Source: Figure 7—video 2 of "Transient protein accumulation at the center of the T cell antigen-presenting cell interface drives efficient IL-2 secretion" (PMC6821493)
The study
The authors image live primary mouse T cells (5C.C7 T cell receptor) meeting antigen-presenting cells (APCs). They change where adaptor proteins go by fusing them to extra protein domains, and ask how protein location at the T cell:APC interface relates to T cell function.

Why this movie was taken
It is a representative example of one fusion, the adaptor SLP-76 joined to the PKCθ V3 domain and GFP, put into the T cells by retrovirus. The APCs are CH27 mouse B lymphoma cells loaded with 10 µM MCC peptide. Antibodies against CD80 and CD86 (10 µg/ml) block costimulation through CD28. Top: differential interference contrast (DIC). Bottom: matching top-down maximum projection of the 3D GFP signal from spinning disk confocal, in rainbow-like false colour (blue low, red high). Only the T cells carry the GFP fusion. Images were taken every 20 s and are played at two time points per second. No clock or scale bar is seen in the two frames supplied.

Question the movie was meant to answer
Where is SLP-76 V3-GFP in the T cell before and during contact with an APC under costimulation blockade, and does this change over time?

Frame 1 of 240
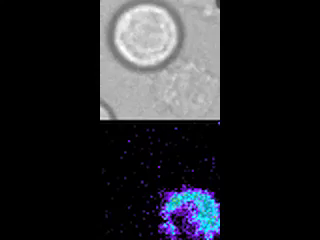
A T cell meets a B cell presenting its antigen, and the question is where one signalling adaptor goes. The 5C.C7 receptor recognises MCC peptide on the CH27 cell's MHC class II. From other work, receptor triggering activates Lck and ZAP-70, which phosphorylate LAT. SLP-76 then joins LAT through Gads and helps assemble PLCγ1, Itk and Vav, driving calcium signalling and actin remodelling (PMC6669380). A motif in the V3 domain links PKCθ to CD28 and the synapse centre (PMC10031136), so the fusion might pull SLP-76 there. The link is not simple: in 5C.C7 cells on bilayers V3 also acted without CD28 engagement, and V3 alone did not localise (PMC3994095). Blocking CD80 and CD86 tests what V3 does to SLP-76 when CD28 lacks its ligands.

At present the T cell shows no synaptic accumulation of SLP-76 V3-GFP. The unlabelled, rounded cell is probably the CH27 cell; the GFP-positive T cell beside it, partly outside the field, is low-contrast and irregular in DIC, probably flattened on the substrate. SLP-76 V3-GFP fills a broad, moderately bright band around a dim region that is probably the nucleus, as expected of a mostly cytosolic adaptor. A few brighter pixels lie on the side toward the APC, but that side is on average no brighter than the far side, so they do not show polarity. The two cells are very close, though a tight, flattened interface is not evident, so this looks like a state before or at first contact.

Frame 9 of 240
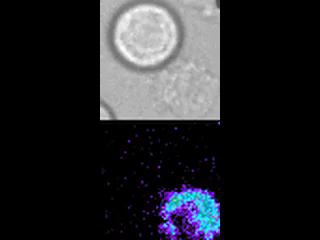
The T cell has not visibly changed, and this interval probably contains no new biological time. Even the random specks of GFP background are the same as before, which independent images 20 s apart would not reproduce, so the movie is almost certainly still showing its first time point.

The lack of movement therefore cannot be read as a stalled T cell or as failed SLP-76 V3-GFP recruitment. SLP-76 V3-GFP still lies in a broad cytoplasmic band, with the slightly brighter patch toward the APC. The patch's persistence does not strengthen the case for early accumulation, because it has not been sampled again. Whether the V3 domain can draw SLP-76 to the interface while CD80 and CD86 are blocked remains open until the next time point appears.

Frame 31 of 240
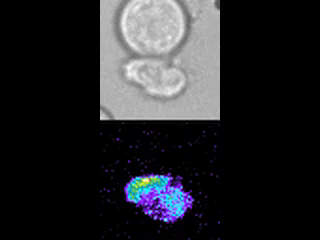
The T cell has coupled to the APC, and SLP-76 V3-GFP is now concentrating at their interface despite the CD80/CD86 blockade. Two new time points have passed, about 40 s. In the first, the T cell drew in from its spread form and elongated beneath the CH27 cell, which bulged toward it; SLP-76 V3-GFP still filled the cytoplasm, brightest toward one end. In the second, the T cell holds a broad, flattened contact, with SLP-76 V3-GFP banded along it, a hot spot near its middle, and a dimmer cell body behind.

Recruitment within about one 20 s step fits rapid binding of a cytosolic pool to newly triggered complexes. Without CD28 ligands, SLP-76 probably arrives at least partly through Gads and phosphorylated LAT, although incomplete blockade or V3 binding elsewhere could contribute. Cytoplasm packed against the contact may explain the wide band, less easily the hot spot. Whether it lasts is the next test.

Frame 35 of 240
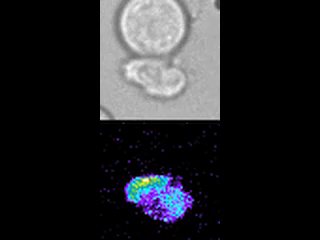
The T cell–CH27 couple is still at the same biological time point: neither cell has moved, and even the random GFP background specks are the same. SLP-76 V3-GFP remains banded along the contact with its central hot spot, but this is the same measurement shown again. It says nothing yet about whether the adaptor is stably held at the synapse without CD28 ligands.

At this one moment, a substantial share of SLP-76 V3-GFP is still in the cell body, where it surrounds a dim area that is probably the nucleus, so recruitment is only partial. From other work, SLP-76 complexes at synapses can be short-lived. The next time point should therefore help separate sustained anchoring from an early burst driven by receptor signalling.

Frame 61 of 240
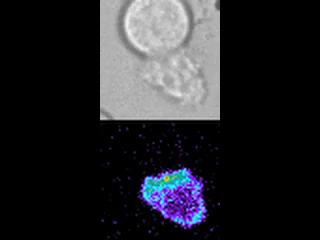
The T cell keeps SLP-76 V3-GFP at the synapse for about 40 s more, two new time points, while the rest of the cell reshapes. It first squared up against the CH27 cell, with fine processes trailing from its far side, then shifted along the APC and extended its body obliquely away. The contact stayed broad, and the CH27 outline blurs there, consistent with close apposition or overlap.

SLP-76 V3-GFP remained banded along the interface. Its hot spot stretched into a short streak, the brightest parts of the contact staying nearly twice as bright as those of the rear, then shrank to a small central focus within a weaker band, about one and a half times the rear. This argues against a burst lasting only one time point, yet recruitment may already be waning. The rear kept its brightness, so bleaching does not explain the fall. Exchange of SLP-76 at receptor-triggered LAT complexes could both sustain the band and let its peak decline; cell rotation could also lower it. In unmodified couples SLP-76 is also central only at first (PMC4523178), so the decline need not mean weak V3 anchoring. Signal along the distal rim, around the probable nucleus, shows that an unrecruited pool remains.

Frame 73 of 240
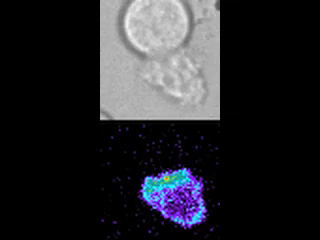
The T cell–CH27 couple has not advanced: the cell outlines, the SLP-76 V3-GFP pattern and even the random GFP background specks match, so this is the same time point, about 80 s after the first image. The unchanged central focus is therefore not evidence that SLP-76 V3-GFP is stably held there, nor that its decline has stopped.

The pattern at this moment does show two levels of enrichment. SLP-76 V3-GFP spans nearly the whole width of the contact, while only a small focus near the middle is much brighter. The wide band probably combines receptor-triggered LAT complexes spread across the interface with cytoplasm packed against it. The focus could be a central signalling cluster, possibly aided by remaining V3 binding, but a few bright pixels in a projection cannot separate these. Whether the focus persists or disperses must await the next time point.

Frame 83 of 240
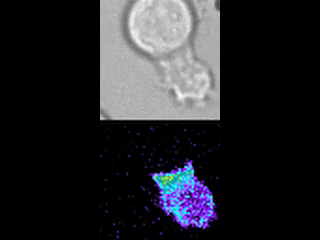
The T cell keeps SLP-76 V3-GFP at the synapse about 20 s later, roughly 60 s after clear recruitment was first seen, but the compact central focus has dispersed. Enrichment now covers several weaker patches on one side of the contact and reaches back into the cell as a wedge. The front as a whole keeps its lead over the rear, so the adaptor has spread out more than it has left. SLP-76 complexes may be breaking up or exchanging. From other work, SLP-76 in such couples often shifts from the centre into a deep actin-rich lamella behind the interface, though costimulation blockade makes this much rarer (PMC4523178); the wedge could be a remnant of that structure. A tilted interface in the projection could also spread the signal.

The T cell has also reshaped its grip. Its contact end flares into two pointed edges, one reaching along the CH27 cell's side, while the body behind is rounder and its far end ruffled. Actin-driven spreading probably extends these edges, consistent with continued engagement. Some of the wedge may simply be cytoplasm crowded into the contact end, since the probable nucleus lies farther back.

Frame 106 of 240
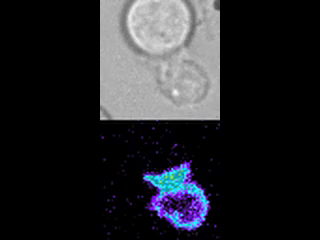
The T cell still holds SLP-76 V3-GFP toward the APC over two more time points (about 40 s), now as a broad, modest enrichment without a dominant focus. In the first, the contact-side signal weakened around a small dim gap, its brightest parts only about a fifth brighter than those of the rear. In the second, it filled in across the contact end, with scattered brighter pixels near the middle. Total cell signal has not fallen, so bleaching does not account for the earlier decline; exchange of SLP-76 at receptor-triggered complexes, or a change in cell tilt, could explain both the dip and the slight rebound.

The T cell has become two-part: a spread contact end with a pointed flank joins a rounder, smoother body through a waist. Actin-driven spreading and relaxation of the rear probably contribute. SLP-76 V3-GFP now rims a much darker, probably nuclear region. The brightest contact signal exceeds the brightest rim by only about a third, so nucleus-free cytoplasm may account for part of the wedge, with a modest share recruited.

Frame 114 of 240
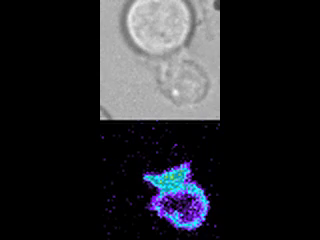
The T cell–CH27 couple is still at the time point about 140 s after the first image: both cells and even the random GFP background specks are unchanged. The apparent persistence of broad SLP-76 V3-GFP enrichment therefore says nothing about its stability, and the slight rebound has not been tested again.

At this moment, SLP-76 V3-GFP extends into both pointed edges where the T cell's contact end spreads along the CH27 cell. The brightest pixels lie slightly behind the leading boundary instead of forming a thin line along it. A tilted or overlapping interface could produce this in a projection, as could cytosolic SLP-76 V3-GFP filling the spread end. Some of the adaptor is probably still bound to receptor-triggered LAT complexes, but this pattern cannot separate bound from free protein. A renewed focus at the next time point would favour continued recruitment.

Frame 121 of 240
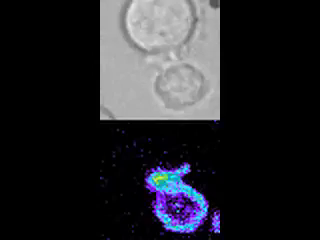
The T cell has concentrated SLP-76 V3-GFP again, about 20 s later. A short bright streak replaces the scattered patches, lying toward one side of the contact end rather than at its centre. This meets the test I set for a renewed focus, but the front as a whole has not gained on the rear, so adaptor already at the contact end has probably been gathered more than newly recruited. Receptor-triggered LAT complexes still cycling SLP-76 may merge as actin moves them. Folding or tilting of this thin region could also gather signal, and compression makes the streak's exact shape unreliable.

The T cell's contact end is reshaping too. One pointed flank has blunted, now holding the streak, while the other has narrowed into a finger-like process. The cell body is rounder and sits back from the CH27 cell, joined by a low-contrast, ruffled region in DIC. Local actin-driven protrusion and retraction probably cause this. Coupling persists, but as an uneven, dynamic contact rather than a stable, centred synapse.

A second GFP-positive cell, presumably another transduced T cell, has come into view near the rear, separated from it by a narrow gap.

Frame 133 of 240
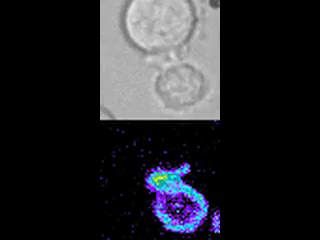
The T cell–CH27 couple is still at the time point about 160 s after the first image: neither cell has moved, and the SLP-76 V3-GFP pattern is the same apart from compression settling. The renewed streak therefore remains a single observation, and its persistence here is not evidence of stable anchoring.

The two channels together do clarify the contact at this moment. Because only T cells carry the fusion, the low-contrast, ruffled material bridging to the CH27 cell includes T cell cytoplasm, and the finger-like process reaches the CH27 cell's edge. The streak lies inside this bridge, slightly behind the CH27 boundary. It could be receptor-triggered complexes on a tilted or folded membrane, or a pool carried inward, on vesicles or by actin flow. Since the probable nucleus fills most of the round body, crowded cytoplasm may explain the bridge's general brightness, but less easily its uneven streak.

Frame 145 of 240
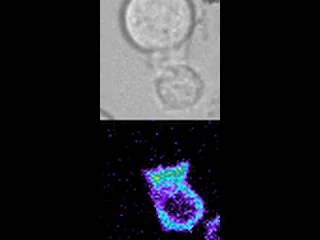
The T cell has re-spread its contact end along the CH27 cell, about 20 s later, and SLP-76 V3-GFP has changed from an off-centre streak to a band across nearly the whole contact. The finger-like process is now a short tip on one of two flared corners, and the bridge to the round body is wider. Renewed actin-driven spreading probably broadened the contact, exposing more T cell receptors to MCC peptide.

The streak was therefore not a stably anchored central cluster. SLP-76 probably redistributed by exchanging among receptor-triggered LAT complexes, or its clusters were moved by actin flow; unfolding of a tilted membrane could look similar. The band is brighter than the nucleus-free cytoplasm just behind it, and its brightest parts exceed those of the rear by about a third, so crowded cytoplasm alone is an unlikely cause and some interface recruitment probably remains. With CD80 and CD86 blocked, the adaptor remains at the contact but shows no lasting central focus.

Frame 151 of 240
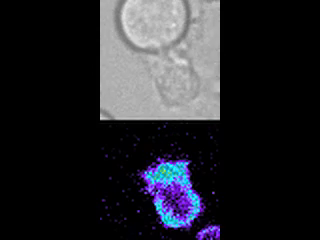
The T cell has lost the continuous SLP-76 V3-GFP band at the synapse about 20 s later, although the adaptor still favours the contact end. Enrichment is now a broader, weaker zone with a small brighter cluster off centre, and much of the zone is little brighter than the cytoplasm at the cell's rear. The band was therefore as transient as the focus and streak before it. Without CD28 ligands, SLP-76 probably keeps joining and leaving receptor-triggered LAT complexes without being held in one place.

The T cell is also pushing further over or under the CH27 cell: its GFP-positive front now overlaps the CH27 edge, one flank has swelled into a lobe, and a prominent fold in DIC lies beside the contact. Actin-driven spreading probably drives this. The overlap could show the interface more obliquely, so part of the broadening may be geometry rather than release. Dim signal over the probable nucleus has risen, perhaps from cytoplasm now lying above or below it.

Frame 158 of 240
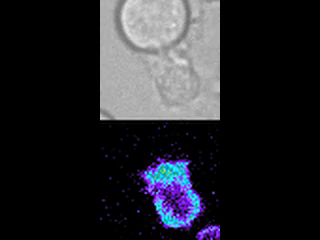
The T cell–CH27 couple is still at the time point about 200 s after the first image: both cells, the SLP-76 V3-GFP pattern and the random GFP background specks are unchanged. The small off-centre cluster has therefore not been shown to last, and the loss of the continuous band has not been tested again.

At this moment, SLP-76 V3-GFP enrichment extends well behind the T cell's front, while the front margin itself is dim. Adaptor bound only at a flat, edge-on synapse should form a thinner line. The deeper zone could be an oblique view of the contact, nucleus-free cytoplasm, or an actin-rich lamella behind the interface, where signalling proteins gather in other T cell couples. The rear cytoplasm is nearly as bright as much of this zone, so probably only a modest fraction is bound there now. A thin band reappearing next would favour continued exchange at the membrane.

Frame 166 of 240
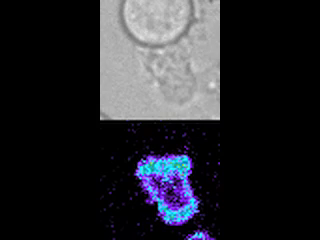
The T cell has re-spread along the CH27 cell, about 20 s later, and SLP-76 V3-GFP now forms a more even band across the widened contact end, with only slight bright patches toward its two flanks. The single off-centre cluster has gone, so it was as short-lived as the earlier focus and streak. The band is shallower than the previous zone but not thin, and the rear cytoplasm is almost as bright, so my test for renewed membrane exchange is only partly met. Without CD28 ligands, some adaptor probably still cycles at receptor-triggered LAT complexes, but strong central anchoring is not evident.

The T cell body has also straightened: the waist has largely disappeared, and the dim, probably nuclear, region extends closer to the contact. Actin-driven spreading and forward movement of the nucleus could squeeze cytoplasm into front and rear caps, explaining much of this pattern. The front still overlaps the CH27 edge, so an oblique contact may also thicken the band.

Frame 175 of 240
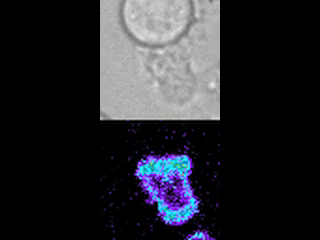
The T cell–CH27 couple is still at the time point about 220 s after the first image: both cells, the SLP-76 V3-GFP pattern and even the random GFP background specks are unchanged. The even band's persistence is therefore not evidence of stable retention at the synapse.

At this moment, the T cell's rear cap serves as an internal control, because it is nucleus-free cytoplasm far from the APC. SLP-76 V3-GFP is nearly as bright there as across most of the contact band, and only scattered pixels toward the two flanks clearly exceed it. Most of the band could therefore be free cytosolic adaptor, with a modest fraction probably bound at receptor-triggered LAT complexes near the flanks. With CD80 and CD86 blocked, V3 shows no obvious central pull here, although an oblique contact could hide a thin bound layer. A new focus clearly brighter than the rear cap would favour renewed recruitment.

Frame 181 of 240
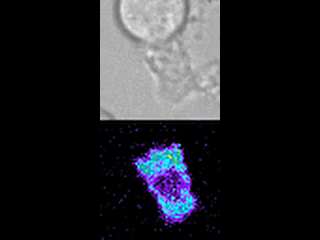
The T cell stays coupled as the CH27 cell shifts about 20 s later, extending its front after it while its rear stays nearly in place. The CH27 outline fades where they meet, consistent with close apposition or overlap. One corner of the T cell's contact end now reaches forward and the other has narrowed to a sideways point, so actin-driven protrusion, perhaps with pulling through adhesion, probably maintains the contact.

SLP-76 V3-GFP has gained a little contrast at the front: a tiny cluster, set off-centre toward the forward corner, and patches toward both flanks exceed the rear cap, which keeps its brightness. The gain is slight, with the brightest front signal only about a fifth above the brightest rear, so it barely meets my test for renewed recruitment. Receptor-triggered complexes may still recruit some adaptor without normal CD28 ligation. The cluster is only a few pixels within a deep, uneven zone, so noise, tilt or cytoplasm moving forward could contribute, and central anchoring remains unsupported.

An unlabelled, ruffled object, possibly another cell, now abuts the T cell's side; whether they interact is unclear.

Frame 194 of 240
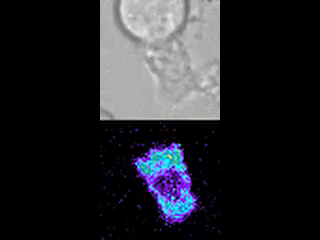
The T cell–CH27 couple is still at the time point about 240 s after the first image: the cell outlines, the SLP-76 V3-GFP pattern and the random GFP background specks are unchanged. The modest renewed recruitment has therefore not been retested, and the small cluster has not been shown to last.

At this moment, matching the two channels suggests that the bright patches are not equivalent. The small cluster lies near the CH27 border, where receptor-triggered LAT complexes would be expected. The patch in the T cell's sideways point sits farther back, beside the CH27 cell, so it may be cytoplasm or an actin-rich protrusion rather than adaptor bound at the synapse. Because the T cell's front overlaps the CH27 edge, a top-down projection cannot settle this. If the border cluster outlasts the flank patch, that would favour recruitment at the interface without normal CD28 ligation.

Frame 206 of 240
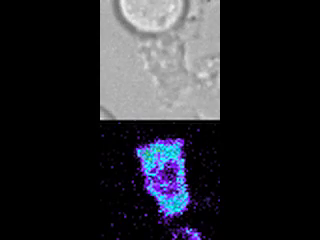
The T cell stays coupled and straightens behind the CH27 cell about 20 s later, but SLP-76 V3-GFP loses most of its front bias. The small cluster near the CH27 border has gone, leaving a weaker patch at the flank, so the test I set goes against durable recruitment at the border. The brightest front signal is now only about a tenth above the rear cap, suggesting that most adaptor is cytosolic, roughly 220 s after clear recruitment began. Receptor-triggered complexes have probably turned over without V3 holding the adaptor in place. From other work, deep SLP-76 accumulation is largely confined to the first three minutes even with CD28 ligands present (PMC4523204), so lost costimulation need not be the cause. A tilted contact could also hide a bound layer.

The CH27 cell has drawn back slightly and its border is again a clear curve. The T cell's front follows, and its sideways point has swung forward into a squared corner, probably through actin-driven spreading and adhesion. The flank patch now lies closer to the interface, so some local recruitment remains possible.

The unlabelled neighbour now appears separated from the T cell. The second GFP-positive cell, which first came into view at about 160 s and was out of view 20 s ago, is again seen beyond the rear, without visible contact.

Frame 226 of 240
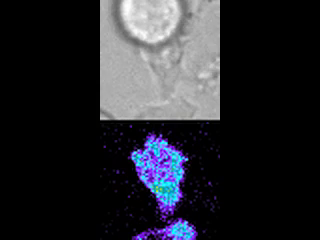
The T cell stays coupled, but SLP-76 V3-GFP no longer favours the APC side. Over two new time points, about 40 s, the CH27 cell first moved back over or under the T cell and bulged to a blunt point, then rounded up again. Overlap grew from about a fifth to over a third of the T cell's area, partly because the CH27 cell moved; the T cell's own front advanced only slightly. That front has split into uneven lobes, probably through local actin-driven protrusion, while its rear tapers to a tail.

The front band thinned to a rim with a flank patch, which then faded, and the brightest SLP-76 V3-GFP now sits behind the cell body, away from the overlap. In the first time point a dim, probably nuclear, region lay within the overlap, so the nucleus may have moved up to the contact, as in other 5C.C7 couples (PMC4523204), and displaced cytoplasm rearward. Turnover of receptor-triggered complexes, with V3 not holding the adaptor, could also contribute, and a face-on contact might hide a thin, spread-out bound layer. The rear pixels are about as bright as the recent front clusters, so clusters of that size need not mark recruitment.

The second GFP-positive cell now lies close to the tail; contact is unclear.

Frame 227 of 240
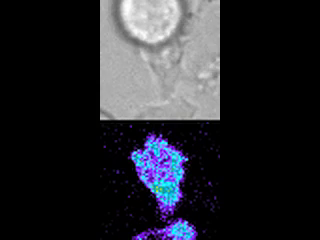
The T cell–CH27 couple has not advanced: both cells, the SLP-76 V3-GFP pattern and the random GFP background specks are unchanged, so this is still the time point about 300 s after the first image. The rearward enrichment has therefore not been shown to last.

At this moment, the T cell's lobed front lies well inside the CH27 outline, while its brightest SLP-76 V3-GFP sits clearly outside it, toward the tapering rear. The signal within the overlap is no higher than the cell's average. A dense adaptor layer on a face-on contact should still brighten the overlap in a maximum projection, so only a thin, spread-out layer could easily escape notice. The dim, probably nuclear, region is now poorly bounded, so the nucleus cannot be placed securely. Most adaptor is probably cytosolic, pooled where the nucleus leaves room in the rear, although a vesicle-associated pool is possible. Continued overlap without front enrichment suggests that cell coupling can outlast strong SLP-76 recruitment when CD80 and CD86 are blocked.

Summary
The 5C.C7 T cell recognises MCC peptide on the CH27 cell. From other work, receptor-triggered Lck and ZAP-70 phosphorylate LAT, and Gads carries SLP-76 to it (PMC6669380). V3 was expected to add CD28-linked anchoring at the synapse centre, although it can act without CD28 engagement (PMC3994095).

At 0 s, before or at first contact, SLP-76 V3-GFP was broadly cytoplasmic around a probable nucleus. By 40 s the T cell had coupled and concentrated the adaptor along the interface, the brightest front signal reaching almost twice that of the rear on the display scale at 40–60 s. A focus at 80 s dispersed by 100 s. An off-centre streak formed at 160 s and became a band at 180 s. By 220 s the front was little brighter than the rear cap, and at 300 s the brightest signal lay behind the cell body, although the cells still overlapped.

The contact end repeatedly spread, narrowed and re-spread, probably through actin. Transient receptor-triggered recruitment without lasting V3 anchoring could explain this, with tilt, nuclear movement and crowded cytoplasm contributing in part. Whole-cell signal did not fall, so bleaching is not supported.

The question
Answered partly. SLP-76 V3-GFP starts largely cytosolic (frame 1), so it is not visibly pre-clustered, although pre-coupling sampling is sparse. It enriches at the interface by 40 s (frame 31), with a near-central focus at 80 s (frames 61–73). Location then changes: dispersed (83), off-centre streak (121–133), band (145), nearly equal front and rear (166–175), and rear-enriched (226–227). Recruitment under blockade is therefore early, partial and transient, without lasting central accumulation.

Companion couples give context. LAT V3-GFP under the same blockade kept a bright interface focus for over five minutes, so blockade does not in general prevent a V3 fusion from staying. Unmodified SLP-76-GFP with full costimulation also waned, but kept interface enrichment for longer; SLP-76 Vav-GFP under blockade faded to near uniformity. With one couple each, and top-down projections, the transience cannot be assigned to lost CD28 ligation: SLP-76 accumulation is brief in unblocked couples too (PMC4523204).

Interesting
First, bright clustering waned and returned: focus at 80 s, dispersal, then streak at 160 s. At 160 s the front as a whole did not gain on the rear, so adaptor was probably regathered within the contact rather than newly recruited. Confidence is low to moderate, because tilt could mimic this. Faster 3D imaging with LAT and actin markers, plus calcium readout, would test it.

Second, SLP-76 V3-GFP gathered behind the body at 300 s while over a third of the T cell overlapped the CH27 cell, which had moved back over or under it. This could be cytoplasm displaced by a nucleus moving to the contact, a vesicle pool or lost polarity. The observation is fairly secure, its cause uncertain. Co-imaging free cytosolic red protein, a nuclear dye and vesicle markers would separate these.

Third, the T cell's contact end narrowed to a bridge with a finger-like process at 160 s, then re-spread. Coupling may outlast strong SLP-76 recruitment, perhaps through LFA-1 adhesion. Confidence is moderate for the reshaping, low for the mechanism. LFA-1 blockade or actin inhibitors, compared with unblocked CD28 couples, would test it.

